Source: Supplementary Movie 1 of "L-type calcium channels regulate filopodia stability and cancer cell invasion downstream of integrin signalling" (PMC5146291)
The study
The authors study filopodia (thin, actin-rich finger-like protrusions), calcium and invasion in cultured cancer cells, using drugs, gene silencing and live imaging.

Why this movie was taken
To test the response of these cells to BAY K8644 (1 μM), a drug that activates L-type calcium channels. MDA-MB-231 human breast cancer cells transiently express the GFP-based calcium sensor GCaMP6s (brighter when calcium rises) and sit on fibronectin-coated glass. Single greyscale panel, TIRF microscope (only the part of the cell close to the glass is lit), 63x objective, 37 °C. One picture every 10 s; the printed clock runs from 0 to 790 s. The drug is added during imaging; the label "Bay K 8644" is absent in the first frame and present in the last. No scale bar is visible in the frames seen.

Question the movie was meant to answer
Does the calcium signal in these cells change after the drug is added, and if so when, where and for how long?

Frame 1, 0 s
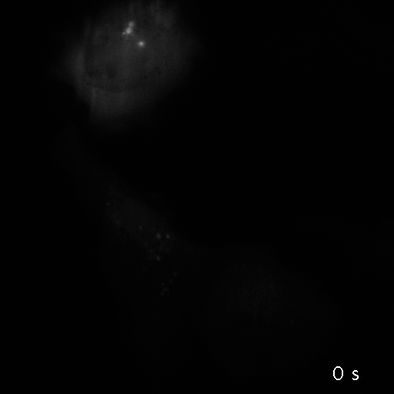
These breast cancer cells are holding cytosolic calcium near rest, as far as a single frame of GCaMP6s can tell. In cells generally, pumps in the plasma membrane and endoplasmic reticulum keep cytosolic calcium around 100 nM, about ten-thousandfold below the outside, so even brief channel opening can raise it sharply next to the membrane. L-type channels are voltage-gated and best known from muscle and neurons. BAY K8644 favours their long openings, so a response here would suggest that these non-excitable cells carry working channels that open at their resting voltage. Calcium entering at the adherent surface could then act on nearby actin and adhesion regulators.

Before the drug label appears, one broad cell shows weak, diffuse sensor signal, while an elongated neighbour and a third spread cell are barely detectable. That difference need not mean different calcium levels: transient expression gives each cell a different amount of sensor, and TIRF favours closely attached membrane. The curved boundary inside the brightest cell is possibly the edge of its nucleus. The compact bright spots in two of the cells are probably sensor aggregates or autofluorescent lysosomes; local calcium release would flicker, which later frames can test. Each cell's own baseline is therefore the reference.

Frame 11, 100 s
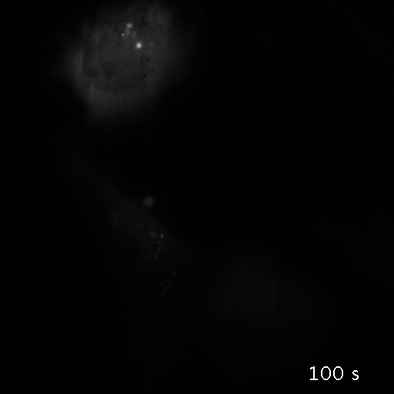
All three cells still hold calcium close to their own baselines, with no drug label yet: over 100 s the sensor signal in the cell bodies shows no wave or flash. It does creep upward, by roughly 10% in the middle of the broad cell, 15% in the elongated cell and 30% in the dim third cell. That is slow, shared and partly confined to the cell centres, so settling focus or closer contact with the glass could explain it as well as a small rise in resting calcium. These cells are therefore not spiking spontaneously on this timescale, which makes a later rise easier to credit to BAY K8644.

The bright spots persist and drift slowly, and the cluster in the broad cell loosens. That favours vesicles such as lysosomes being moved about, or sensor aggregates, over brief calcium release, though 10 s sampling would miss fast puffs.

A round body appears at the elongated cell's edge, faint at 20 s, clear by 30 s and still there at 100 s. It is possibly a bleb, where pressure pushes membrane off the actin cortex and cytosol carrying sensor fills it. A vesicle or cell fragment settling into the TIRF field would look similar, so its brightness alone does not show local calcium entry.

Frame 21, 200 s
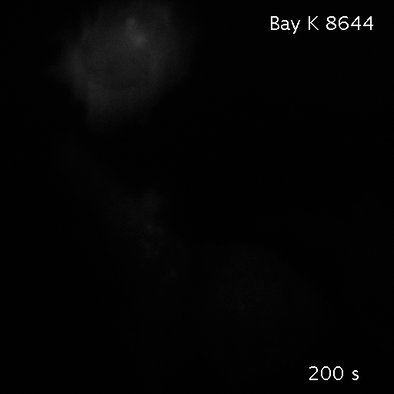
The cells hold their calcium baselines up to 180 s, and at 200 s, the first view here with the drug label, none shows a rise. All three cells look dimmer and the compact spots blur together, which is best read as focus slipping, probably as drug was added, rather than calcium falling. A small early rise could be hidden by this blur.

Some delay would be unsurprising: BAY K8644 must mix through the medium and enter the membrane, where it prolongs openings and shifts activation to more negative voltages rather than forcing channels open. GCaMP6s itself responds within about a second, so the sensor should not be what limits a response at this sampling.

Until 180 s the spots stayed lit, further favouring lysosomes or aggregates over calcium puffs. The round body also persisted for about 150 s, longer than a typical bleb cycle of one to two minutes, so a vesicle or attached fragment now seems somewhat likelier.

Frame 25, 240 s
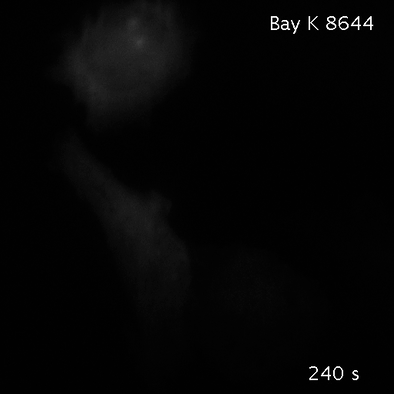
The elongated cell now raises its cytosolic calcium, 30-40 s after the drug label appears. Its middle is near baseline through 230 s, but the part reaching toward the broad cell is already about a third brighter at 230 s, and by 240 s GCaMP6s is two- to fivefold above rest along the whole length. The response therefore probably begins in that extension, although 10 s sampling cannot follow its spread. Refocusing is a poor explanation, because the broad cell gains under a tenth and the third spread cell stays dim.

L-type channel opening by BAY K8644 is the expected trigger, but one responding cell without a vehicle control cannot prove it. A small foot followed by a steep climb suggests calcium entry that is then amplified, perhaps by release from the endoplasmic reticulum, although GCaMP6s's steep calcium dependence would also sharpen a gradual rise. The neighbours may have fewer active channels or a more negative membrane potential.

The knob at this cell's edge brightens with it; if it is the earlier round body, shared cytosol makes a bleb or protrusion likelier than the detached fragment I favoured.

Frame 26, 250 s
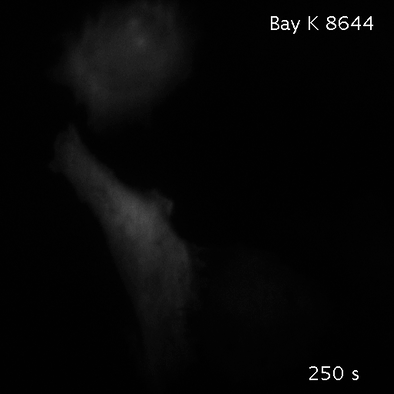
The elongated cell keeps raising its calcium: GCaMP6s brightens roughly two- to threefold in 10 s along the whole visible cell, while the broad cell stays near its previous level and the third cell gains about a fifth. The rise therefore spans at least two frames. Entry through L-type channels that outpaces the pumps, with or without release from the endoplasmic reticulum, would fit this climb. The middle of the cell looks brightest only because it was brightest at rest: relative to rest the signal is about eightfold up there and about tenfold along the extension toward the broad cell and along the flank facing the third cell. The load is thus cell-wide, with no sign of a stronger mid-body source.

The cell's end near the broad cell and fine projections on the flank facing the third cell become visible. The projections are possibly filopodia or retraction fibres; brighter sensor probably reveals them rather than calcium having built them within 10 s. The knob, broad-based and angular, looks more like a small protrusion than a rounded bleb.

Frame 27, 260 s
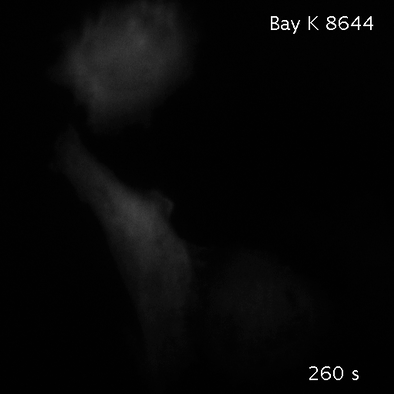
The elongated cell is already clearing calcium: by 260 s GCaMP6s falls about 15% in its middle and by some 40% at the end near the broad cell. The rise therefore peaks near 250 s at this sampling and looks like a transient, not a plateau. Pumps returning calcium to the endoplasmic reticulum and to the outside now probably outpace entry. Calcium-dependent inactivation of L-type channels or emptying of the stores could help, even with the drug still present.

Meanwhile both neighbours begin to respond: the third cell's sensor signal roughly doubles over 10 s, though it remains dim, and the broad cell brightens by about a third across its body. Cells changing in opposite directions make a uniform focus or illumination shift unlikely. The neighbours therefore respond later rather than not at all, weakening my suggestion that they have fewer active channels. Separate response delays could explain this, as could a signal such as released ATP passing between cells; the frames cannot distinguish them. In other work MDA-MB-231 cells release ATP and answer it with calcium transients through P2Y2 receptors [PMC4406012].

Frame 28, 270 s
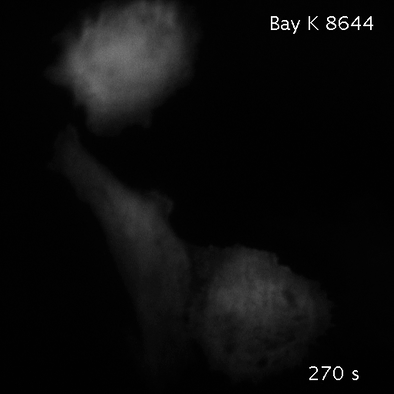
Both neighbours now raise their calcium in earnest. GCaMP6s roughly doubles across the broad cell, and the third cell's signal rises almost fivefold in 10 s, to about twelve times rest, outlining it to its ragged margin. The elongated cell's middle dims only slightly and its end near the broad cell regains a little signal, so its clearance is uneven. The neighbours began roughly 20-30 s after the elongated cell, so I was wrong to suggest they had fewer active channels.

The drug should reach such close cells almost together, so the stagger probably reflects how long each takes to admit enough calcium through L-type channels, perhaps to trigger store release. Both neighbours rising together after the elongated cell also fits a released signal such as ATP, which remains untested here.

The third cell's dark patches are probably vesicles or organelles excluding cytosolic sensor, or membrane lifted off the glass, rather than low-calcium zones. The short spikes at its edge are probably existing protrusions that brighter sensor has revealed.

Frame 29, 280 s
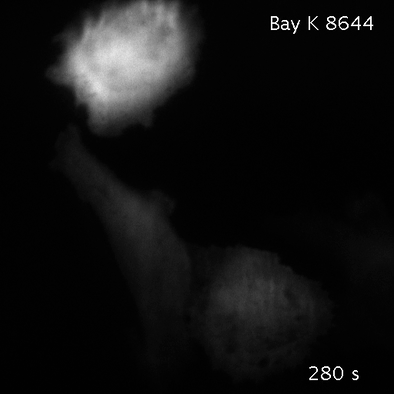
The broad cell is still filling with calcium while the elongated and third cells are clearing it, and a fourth cell beyond the third now joins in. The broad cell's GCaMP6s signal roughly doubles for the second frame running, across the whole body out to its marginal lobes. The strip near its edge was already brighter at 270 s, so it probably reflects closer adhesion or more sensor rather than an entry site. Its absolute brightness also owes something to its higher sensor level.

The fourth cell, barely detectable at rest, brightens severalfold from 270 to 280 s and shows a tapering process and a rounded lobe. It is dim in absolute terms, probably because it carries little sensor or sits loosely on the glass, but relative to rest its rise is comparable to the others'.

The third cell dims by about an eighth after peaking near 270 s, and the elongated cell's middle continues to decline while its end near the broad cell holds. The cells therefore do not share one time course. A signal such as ATP spreading outward is neither required nor excluded by this order. Cells probably differ in the balance of channel entry, store release and pumping.

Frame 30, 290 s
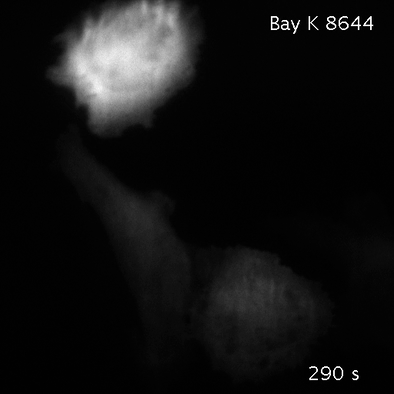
The broad cell is approaching its calcium peak: after doubling in each of the two previous intervals, its GCaMP6s signal rises only slightly by 290 s, to seven or eight times rest. Influx and any store release are probably now nearly balanced by pumping, although GCaMP6s nearing saturation would flatten the trace in the same way. The rise stays cell-wide and the margin keeps its lobes, so this calcium load has not visibly reshaped the edge within 30 s.

The elongated cell keeps clearing calcium. Its end near the broad cell loses about a third of its signal and dims faster than mid-body, yet still stands at roughly four times rest. A thin process has more membrane per volume, so plasma membrane pumps could empty it faster. The third cell dims only marginally, so its early fall has slowed.

The fourth cell, beyond the third, dims by about a sixth after its jump at 280 s, most clearly in its rounded lobe. It therefore peaks near 280 s at this sampling and is already past its own maximum while the broad cell reaches its own.

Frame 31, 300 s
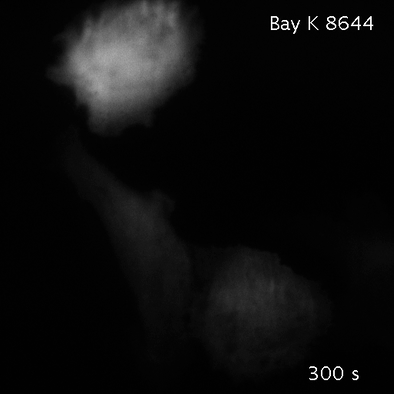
The broad cell has now passed its calcium peak: GCaMP6s drops by roughly a third in 10 s across its whole body and marginal lobes. At this sampling it peaks near 290 s, about 40 s after the elongated cell, so it too produces a transient despite the drug's presence. Such a prompt fall makes a long-saturated sensor less likely and suggests that pumps now outpace entry and any store release. L-type channel inactivation or store depletion could contribute, but the frames cannot separate them.

The elongated, third and fourth cells also dim, each by about a tenth to a fifth. With all four falling together, a slight focus shift may exaggerate the decline, though the broad cell's drop looks too large for that alone.

The cell margins keep their shape, so calcium has not visibly remodelled these edges yet; actin changes may take minutes. All four sensor-positive cells have now risen and begun to recover, each on its own schedule.

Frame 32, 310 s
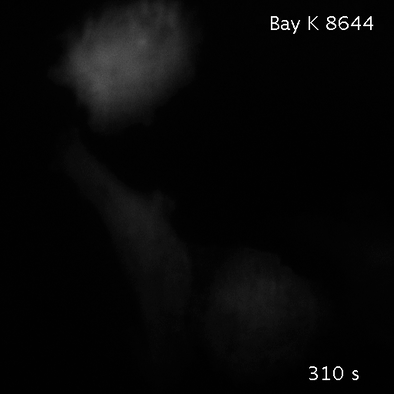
The broad cell is clearing its calcium load faster than before: GCaMP6s falls by roughly half across its whole body by 310 s, after losing about a third in the previous interval. Pumping now probably far exceeds any remaining channel entry or store release. Because GCaMP6s responds steeply to calcium, this halving may reflect a smaller proportional fall in calcium itself.

The third and fourth cells lose nearly as much, a little under half each, while the elongated cell's middle loses about a quarter and its end near the broad cell holds. The elongated cell, first to rise, is thus the slowest to clear. Such unequal falls make the focus shift I suggested at 300 s a weaker explanation. The cells probably differ in pump density, in how much calcium their stores take back, or in how much still enters.

A compact spot stands out again in the broad cell as the surrounding signal falls, consistent with a vesicle or sensor aggregate previously masked by cytosolic brightness.

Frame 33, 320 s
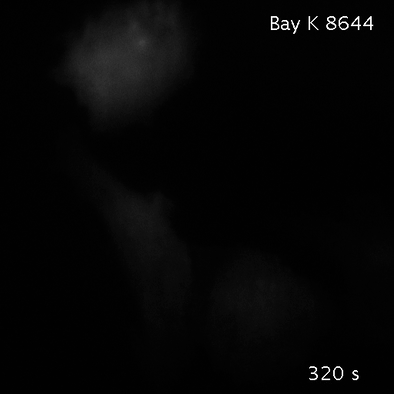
The broad cell keeps clearing calcium at a steady proportional rate. GCaMP6s falls by about two-fifths by 320 s, and the part above its resting level has dropped by about two-thirds in each of the last two intervals, a half-time near 6-7 s. Such a decay is what pumps removing calcium in proportion to its level would produce, with little remaining entry or store release to oppose them. GCaMP6s takes a second or more to release calcium, so it probably slows this decline only slightly.

The elongated cell declines too: its end near the broad cell is back at its resting level, while mid-body is still more than twice rest. Clearing the thin end first fits its larger membrane area for its volume. The third cell also fades by nearly half, its margin barely traceable. All the responses therefore look transient so far, although the drug label remains.

In the broad cell, the compact spot stands out more sharply while the cytosol dims, further favouring a vesicle or sensor aggregate over a site of calcium release.

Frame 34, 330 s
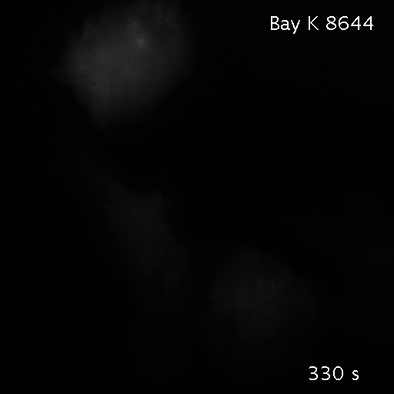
The broad cell's calcium clearance is slowing as it nears its resting level: GCaMP6s dims only slightly across the cell by 330 s, to about a quarter above its level just before the rise. Pumps slow as cytosolic calcium falls, and at rest they only need to match a small leak, so this flattening is expected. Residual channel entry with the drug still present could hold calcium slightly above baseline.

The elongated cell loses proportionally more signal, fading to a dim mid-body about half above rest, with the end near the broad cell already at its resting level about 90-100 s after the rise began. The third cell hardly changes and still stands at nearly three times rest, so its clearance has paused well above baseline. Such differences are unlikely to come from a shared focus or illumination shift.

The spot in the broad cell stays lit as the cytosol settles, again unlike a calcium puff. No second rise has started in any cell.

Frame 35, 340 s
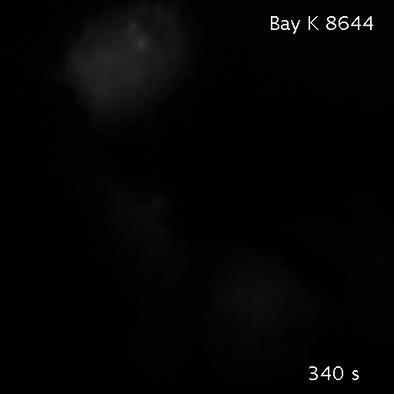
The elongated cell is completing its calcium recovery: by 340 s GCaMP6s is back at its level just before the rise along most of the cell, about 90 s after its peak. The third cell dims slightly but remains more than twice its own rest. The broad cell loses only about a tenth and sits some 15% above its pre-rise level, so its clearance has nearly levelled off about 50 s after its peak. A small remaining entry through L-type channels or calcium handed back by mitochondria could hold it there.

The elongated cell's knob stays visible while the adjoining body fades. Slower calcium removal there is possible, but closer contact with the glass or more trapped sensor is likelier, since calcium should exchange quickly with the cytosol through a broad base. The knob has outlasted the transient, which makes a short-lived bleb less likely. No cell has begun a second rise.

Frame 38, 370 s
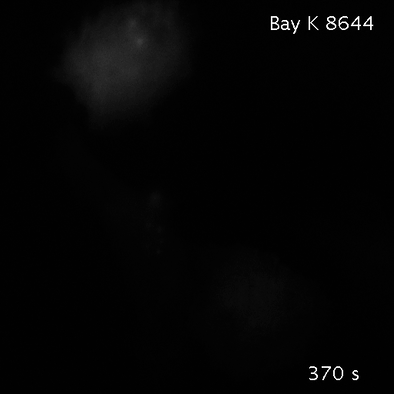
The elongated cell overshoots its recovery: GCaMP6s in its middle falls below the level it held just before the rise by 350 s, and by 360-370 s it is at about half that level, with its thinner ends down by a quarter to a third. The broad cell, still about a quarter above its own pre-rise level, does not share the fall, so a common focus or illumination change is an unlikely cause. Calcium-stimulated pumps that stay active could pull resting calcium below its start, as could calcium-activated potassium channels, which are active in these cells [PMC9652252], by making the membrane more negative and closing L-type channels. The cell lifting slightly off the glass would look similar.

As the cytosol dims, a short row of compact spots emerges beside the knob by 360 s and remains at 370 s. These are probably vesicles or sensor aggregates like those seen before the drug, because local calcium puffs should not persist across frames.

The third cell fades further but is still above rest, and the broad cell's lobed margin is largely unchanged. No cell has begun a second rise; L-type channel inactivation or incompletely refilled stores could explain this pause.

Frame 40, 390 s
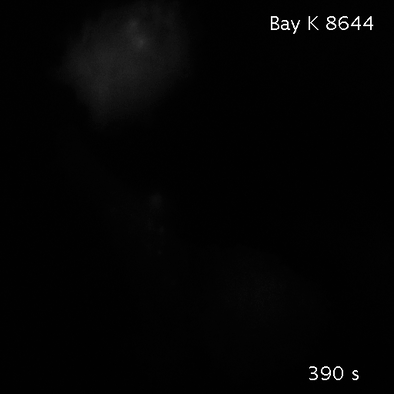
The broad cell resumes clearing calcium: GCaMP6s falls by about a quarter across its body from 370 to 390 s and reaches its pre-rise level, about 100 s after its peak. A fast fall, a shelf and then a second fall suggest that something held calcium slightly up for several tens of seconds. Mitochondria handing back what they took up, or waning entry through L-type channels, could each do this. Steady photobleaching would not start so abruptly, although it may add to the dimming.

The third cell also returns to its pre-rise level, about 120 s after its peak. The elongated cell's cytosol stays at about half its own pre-rise level, neither falling further nor recovering. The knob and a few of the compact spots beside it remain visible, as does the spot in the broad cell, again fitting vesicles or sensor aggregates rather than calcium puffs. No cell starts a second rise, so the response still looks like one transient per cell.

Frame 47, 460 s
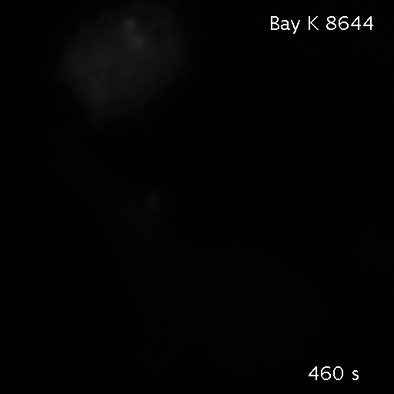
The broad and third cells now sink below the levels they held just before their rises, as the elongated cell did earlier. From 390 to 460 s the broad cell's GCaMP6s signal falls by about a quarter, mostly before 420 s, ending some 30% under its pre-rise level, and the third cell falls by a similar share by 410 s and then stays flat. The elongated cell is unchanged at about half its earlier level. Each cell undershoots after its own transient rather than at one shared moment, which favours physiology over bleaching or focus: pumps still stimulated by the calcium load, or a membrane made more negative so that fewer L-type channels open even with BAY K8644 bound. Looser contact with the glass after each transient remains possible.

No cell starts a second calcium rise, although the drug label has been on for about 260 s, so sustained L-type entry large enough to keep calcium clearly raised looks unlikely.

The compact spots beside the elongated cell's knob fade after 400 s, probably through a slight focus shift or vesicles leaving the thin lit layer. In the broad cell, both spots persist. Its lobed margin is broadly unchanged, so the transient has produced no obvious remodelling at this resolution, although dim, fine filopodia could go unseen.

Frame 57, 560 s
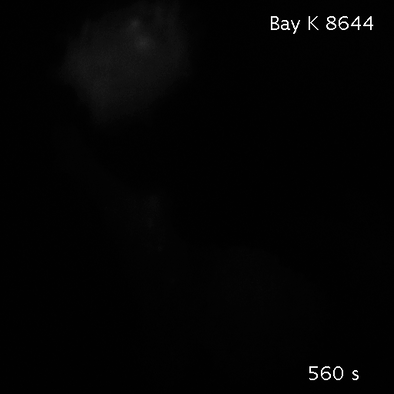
All three cells stay quiet from 460 to 560 s at levels below those they held just before the drug response: about 70% for the broad cell, two-thirds for the third and half for the elongated cell. The broad cell's GCaMP6s signal now holds nearly level, where before it fell. Steady photobleaching should have continued, so the earlier decline looks more like calcium, or contact with the glass, settling at a new low. Channel entry, leak and pumping therefore seem balanced, and any current BAY K8644 still sustains is too small to show as a rise. There is no second transient about 360 s after the drug label appeared.

In the elongated cell, the bright round body within the knob fades steadily after 490 s while a few compact spots beside it become visible again. The spots' return favours vesicles or aggregates moving in and out of the thin lit layer. The round body may be leaving that layer, shrinking or dispersing, and its fading in a cell whose cytosol is steady shows that it does not simply report cytosolic calcium. The broad cell keeps both its spots and its angular outline, so resting calcium brings no clear late remodelling, though its dim edge would hide fine filopodia.

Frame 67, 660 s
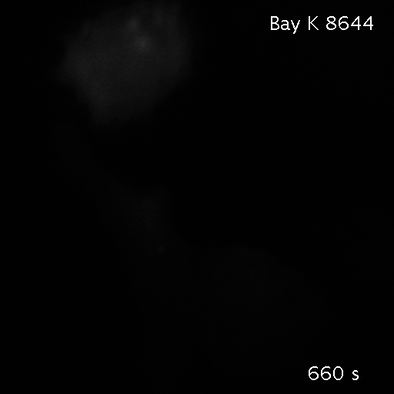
The cells stay quiet from 560 to 660 s, with no second calcium rise about 460 s after the drug label appeared, but a slow brightening begins. In the broad cell GCaMP6s starts to climb after about 600 s and is some 10% higher overall by 660 s, more at the margins than in the centre. The elongated cell's middle gains nearly a fifth from about 640 s, while the third cell is unchanged. The margins leading the centre suggests closer contact with the glass, at least in the broad cell, although a slow return of resting calcium is also possible. Renewed brightening after a flat stretch again argues against photobleaching as the main cause of the earlier fall.

Within this recording, BAY K8644 has therefore been followed by one transient per cell, not by sustained elevation or oscillation. Whether the channels have inactivated or the cells could still respond is untested; a second stimulus would be needed.

In the elongated cell, the bright round body is lost, yet the knob's angular outline becomes traceable as the cytosol brightens. The knob is thus probably a small protrusion of the cell, and the round body a separate vesicle or fragment inside or on it. The broad cell keeps its two spots and lobed outline.

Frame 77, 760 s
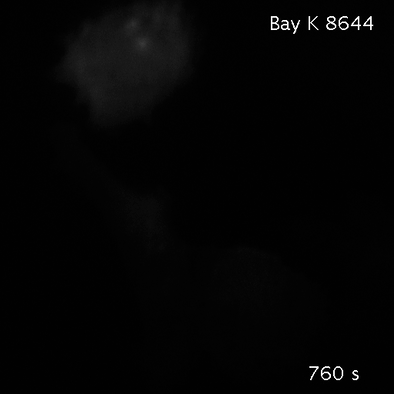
All three cells brighten steadily from 660 to 760 s, but none starts a second transient about 560 s after the drug label appeared. GCaMP6s gains roughly a quarter in the broad cell, a third in the elongated cell's middle and a fifth in the third cell. The climb takes 100 s, whereas in the first response the signal doubled or more in 10 s. It is uneven: the broad cell's margins gain more than its centre, and the elongated cell's middle more than its ends. A calcium rise should be nearly uniform in the cytosol over this time, so cells pressing closer to the glass probably contribute. The edges do not become measurably sharper, which makes a simple focus gain less convincing.

A slow recovery of resting calcium, for instance through L-type channels still held open by BAY K8644 or through refilling of stores by other entry routes, could run alongside. Either way, the cells are climbing back toward their pre-rise levels rather than above them, except at parts of the broad cell's margin. The broad cell keeps its lobed outline, with no clear new protrusions.

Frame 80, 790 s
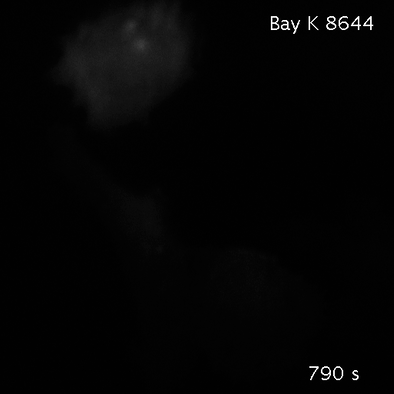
The cells end the recording without a second calcium transient about 590 s after the drug label appeared, but their signals are still climbing: from 760 to 790 s GCaMP6s gains about a tenth in the broad and third cells and a fifth in the elongated cell's middle. All three finish close to the level each held at 200-230 s, so the late climb undoes the undershoot that followed the transients. Slow recovery of resting calcium, through L-type channels or store-refilling routes, would fit this. So would closer contact with the glass, which the stronger gain at the broad cell's margin favours. The broad cell's spots and lobes shift slightly together with the third cell's margin, which suggests field drift rather than protrusion.

Across the movie, each cell produces one cell-wide transient, peaking near 250 s (elongated), 270 s (third), 280 s (a dim fourth cell beyond the third) and 290 s (broad), and returning to its pre-rise level about 90-120 s after its peak. That timing fits L-type entry triggered by BAY K8644, possibly amplified by stores. Without a vehicle control or channel blocker here, an addition artefact or another calcium source cannot be excluded.

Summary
These breast cancer cells keep cytosolic calcium low by pumping it out and into stores, so brief channel opening can raise it sharply. GCaMP6s shows no transient from 0 to 190 s, only a slow upward creep. The drug label is first seen at 200 s, when focus also slips. The elongated cell begins to brighten at 230 s in the part reaching toward the broad cell, and peaks near 250 s; the third cell peaks near 270 s, a dim fourth cell beyond it near 280 s and the broad cell near 290 s. Each rise spans the visible cell and reaches roughly seven to twelve times rest. In the broad cell, the signal above rest then falls by two-thirds every 10 s between 300 and 320 s, as expected if pumps outpace entry. The elongated cell is back at its pre-rise level by 340 s, the third and broad cells by about 390 s. All three then sink below that level, to about half in the elongated cell and two-thirds in the others, and climb slowly back to it between about 600 and 790 s. No second transient follows. L-type entry triggered by BAY K8644, probably with some store release, would fit this sequence, but the source of the calcium is not shown. Cell outlines stay broadly unchanged.

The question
Yes: calcium rises after the drug label appears, in all four sensor-positive cells. The rise begins 30-40 s after the label in the elongated cell (230-240 s), about 20-30 s later in the third and broad cells and by 270-280 s in the fourth. It fills each cell within a frame or two; only in the elongated cell is an early site suggested, in the extension toward the broad cell. Each cell returns to its pre-rise level about 90-120 s after its peak. The frames at 0 and 200 s show baseline, 230-290 s the rises and peaks, 300-390 s the recovery. The movie answers when, where and for how long clearly for these cells, within 10 s sampling and the thin lit layer. It answers only partly whether the drug's action on L-type channels caused it, because it includes no vehicle addition or channel blocker. The paper's movie of one MDA-MB-231 field in vehicle shows fluctuations of up to about a fifth and no comparable transient, but vehicle is not added during that recording and magnification and sampling differ. In the pancreatic cancer movie, cells also rise one after another after the label, though one had already brightened before it.

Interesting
First, neighbours peak 10-20 s apart, in sequence. This could reflect different channel numbers, membrane potentials or store thresholds, or a signal such as released ATP, which MDA-MB-231 cells secrete and sense [PMC4406012]. Pancreatic cells that are well separated also respond in a stagger, which favours cell-by-cell delays. The stagger is clear, its cause unknown. Faster imaging of many cells, with apyrase or a purinergic blocker, would test signalling; voltage imaging would test excitability.

Second, each cell gives one transient and then stays quiet for the rest of the recording under the drug label. Channel inactivation, depleted stores or a return to a potential where few channels open could explain this. The quiet is not universal under this drug: one pancreatic cell fires again about 70 s after its first peak. A second stimulus (high potassium or ATP), nifedipine, and thapsigargin pretreatment would separate the causes.

Third, the sensor signal undershoots after each transient and recovers from about 600 s. The undershoot starts at a different time in each cell, which favours stimulated pumps or hyperpolarization through calcium-activated potassium channels over bleaching or focus. The late recovery is stronger at the broad cell's margin than its centre, so closer contact with the glass probably adds to it. Confidence in the pattern is good, in the cause low; a ratiometric sensor or calcium-insensitive membrane marker, with late channel block, would test it.

